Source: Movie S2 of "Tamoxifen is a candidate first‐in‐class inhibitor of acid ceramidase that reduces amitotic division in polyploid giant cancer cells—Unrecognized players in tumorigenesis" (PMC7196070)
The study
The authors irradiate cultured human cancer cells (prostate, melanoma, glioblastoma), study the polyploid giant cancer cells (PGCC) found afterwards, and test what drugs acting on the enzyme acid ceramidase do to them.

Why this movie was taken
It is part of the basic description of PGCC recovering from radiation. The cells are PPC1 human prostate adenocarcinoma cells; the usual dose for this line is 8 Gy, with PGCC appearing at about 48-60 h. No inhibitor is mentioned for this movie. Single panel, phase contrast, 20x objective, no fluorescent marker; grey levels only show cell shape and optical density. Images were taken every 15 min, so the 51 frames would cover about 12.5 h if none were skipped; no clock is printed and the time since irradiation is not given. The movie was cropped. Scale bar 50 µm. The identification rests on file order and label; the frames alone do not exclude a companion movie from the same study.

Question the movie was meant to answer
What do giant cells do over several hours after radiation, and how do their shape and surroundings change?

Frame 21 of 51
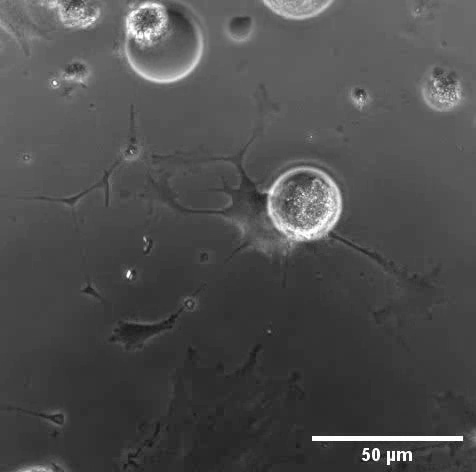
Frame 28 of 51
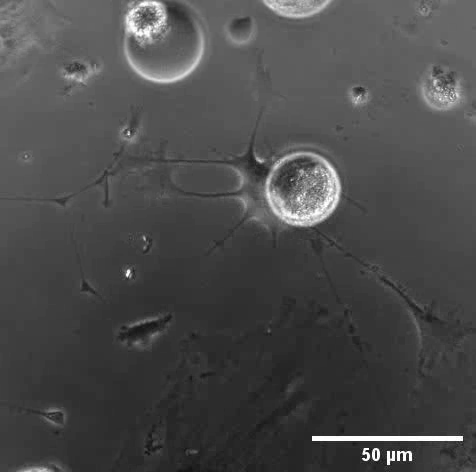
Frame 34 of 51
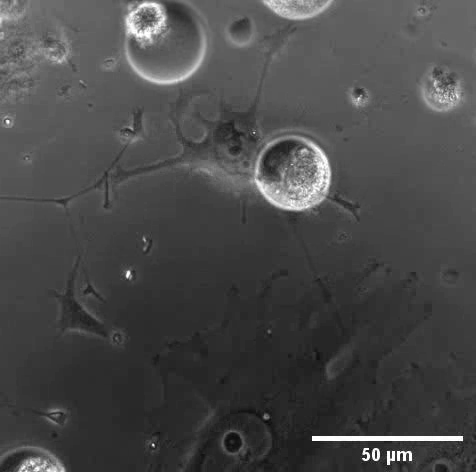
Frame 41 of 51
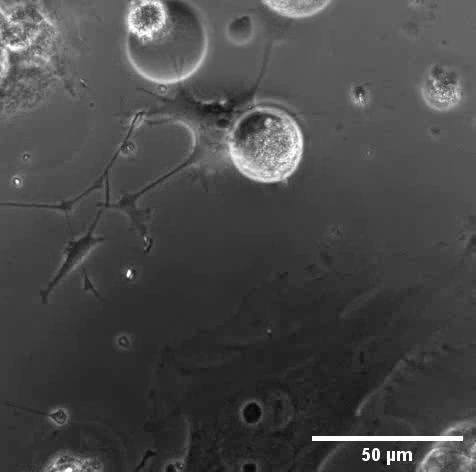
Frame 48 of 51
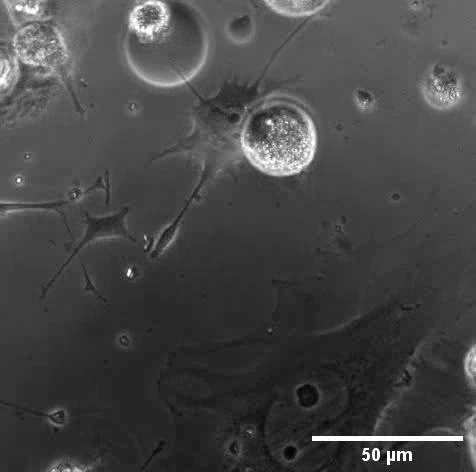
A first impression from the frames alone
An arm parts, and its outer piece lies quiet for hours, then repolarises and crawls. The arm parts between frames 19 and 21. The outer piece compacts and stays nearly still until about frame 29. It then elongates, crawls, spreads and becomes star-shaped by frame 48, with no clear nucleus. Cytoplasts are known to migrate on flat surfaces. What stands out is spontaneous production by a cell with no visible mitosis, then a lag of about 2 h before motility. The lag could be the time needed to rebuild front-rear polarity. If a nucleus is hidden, this could instead be budding of a small cell, which is one proposed route to progeny from giant cells. The frames cannot separate these.

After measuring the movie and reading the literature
Detached cell arm rests, then crawls away
In a culture said to be irradiated cancer cells, the foot of one long cell arm broke off, stayed put for about two and a half hours, then crawled off like a tiny cell; the authors call it a daughter cell, but it may be a piece of cytoplasm without a nucleus.

Untested first: there is no DNA or membrane marker, no follow-up after the movie and no unirradiated control, so whether the piece has a nucleus, and why it pauses, cannot be settled here.

What is seen is one event. A thin cell carrying a large round body has an arm ending in a flat foot. As the body moves away the arm draws out to about 1.2 um and breaks between frames 20 and 21; from frame 24 its line is similar to background. The foot recoils to a compact rod about 4 um across and shifts a net 2.6 um over frames 21-30. It then sets off abruptly, covers about 30 um by frame 40 with a broad front and tapered rear, and ends star-shaped. Specks show no matching drift. The pause is 2.25-2.5 h if every 15-min frame was kept, and the piece blebs during it.

The pause is not a rule. Of four parted pieces followed, one paused and crawled. The right-hand foot left without pausing, a shed tip never moved, and a piece in Movie S3, with LCL521, rounded up about five frames after parting. Polarity rebuilding is therefore only one possible cause. The S3 case shows parting can occur under the drug; one piece says nothing about drug effect.

The source paper already shows this event: Fig 2C circles this piece as a daughter cell and points to a nucleus. Figs S1 and S2 do not show it. The marked spot is about 2.7 um wide and, in the matching frame, no stronger than a floating particle. The arm carries no visible nucleus-sized bulge in frames 6-20, and the spread piece lacks the ringed body seen in a nucleated cell nearby. Against this, that nucleated cell also shows no clear ring in frames 6 and 9, the early arm reaches 3.5-4.9 um in frames 1-5, a weak spot persists in frames 14-19, and compression is heavy. I put a cytoplast at about 0.65 and a nucleated daughter at about 0.25.

Cytoplasts that spread and migrate on flat surfaces are known from artificial enucleation (PMC7500557; PMC12341899). Mononuclear progeny of irradiated giant cells is published with nuclear staining (PMC8334289). What remains is a timed description of one piece and a reason to stain DNA before calling such pieces daughter cells.

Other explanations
1. Nucleated daughter released by budding (the authors' reading), about 0.25. For: Fig 2C inset arrow to 'a single nucleus'; weak spot near the same place in frames 14-19 (DoG 2.3-3.8); long motility. Against: the marked spot is about 2.7 um wide by my scaling, smaller than the dark bodies in neighbours. By speck positions the inset fits frame 14, where the spot scores the same (DoG 3.7) as a free-floating dark spot. No ring or envelope. The persistence test is undecided because the spot lies in codec blocks.
2. A separate cell under the foot, about 0.05. Against: the foot is continuous with the arm from frame 1, widens gradually and recoils with it.
3. A persistent thread to the parent, about 0.03. Against: line signal similar to control from frame 24; a sub-resolution tether is possible.
4. Drift, focus or splice artefact, under 0.02.

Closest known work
Nearest: PMC7196070 (opened), the same event read as nucleated daughter extrusion; no kinetics.
PMC7500557 (opened by passages): enucleated REF52 and HT1080 cells spread fully 3-5 h after reseeding; cites earlier work that polarity and 1D/2D migration do not need the nucleus. There enucleation is by drug and centrifuge; here the piece forms spontaneously.
PMC12341899 (opened by passages): 200 enucleated Amoeba proteus keep migratory patterns; different organism, artificial enucleation.
PMC8334289 (opened by passages): irradiated 4T1 giant cells produce small mononuclear cells, with nuclear staining and colonies; no arm rupture or pause in the passages read.
PMC12904004 (opened by passages): radiation-induced giant cells release progeny by membrane budding; no quiet piece in the passages read.
PMC8125704 (opened by passages): same theme, budding or bursting.
PMC12376581 (abstract only): circulating tumour cells shed nucleus-free fragments under shear.
Left as new: only the timed sequence for one piece (break, about 2.25-2.5 h pause, crawl) and the doubt about the nucleus.

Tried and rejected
Persistent thread: not supported. Drift or splice: rejected. Dark spot as nucleus or particle: undecided. Nuclear visibility control: works in frames 1, 3, 11, 12 and fails in frames 6 and 9 of the nucleated cell, so it is supportive only. Bulge test: clean for frames 6-20 except frame 15, not clean for frames 1-5. Pause as a general property: rejected, 1 of 4 pieces. In S3 an earlier tip (frames 37-59) stayed tethered, so not counted. Parting pieces in S1 and S3 were looked for by eye, not counted exhaustively. Searches for spontaneous motile tumour cytoplasts gave no closer match.

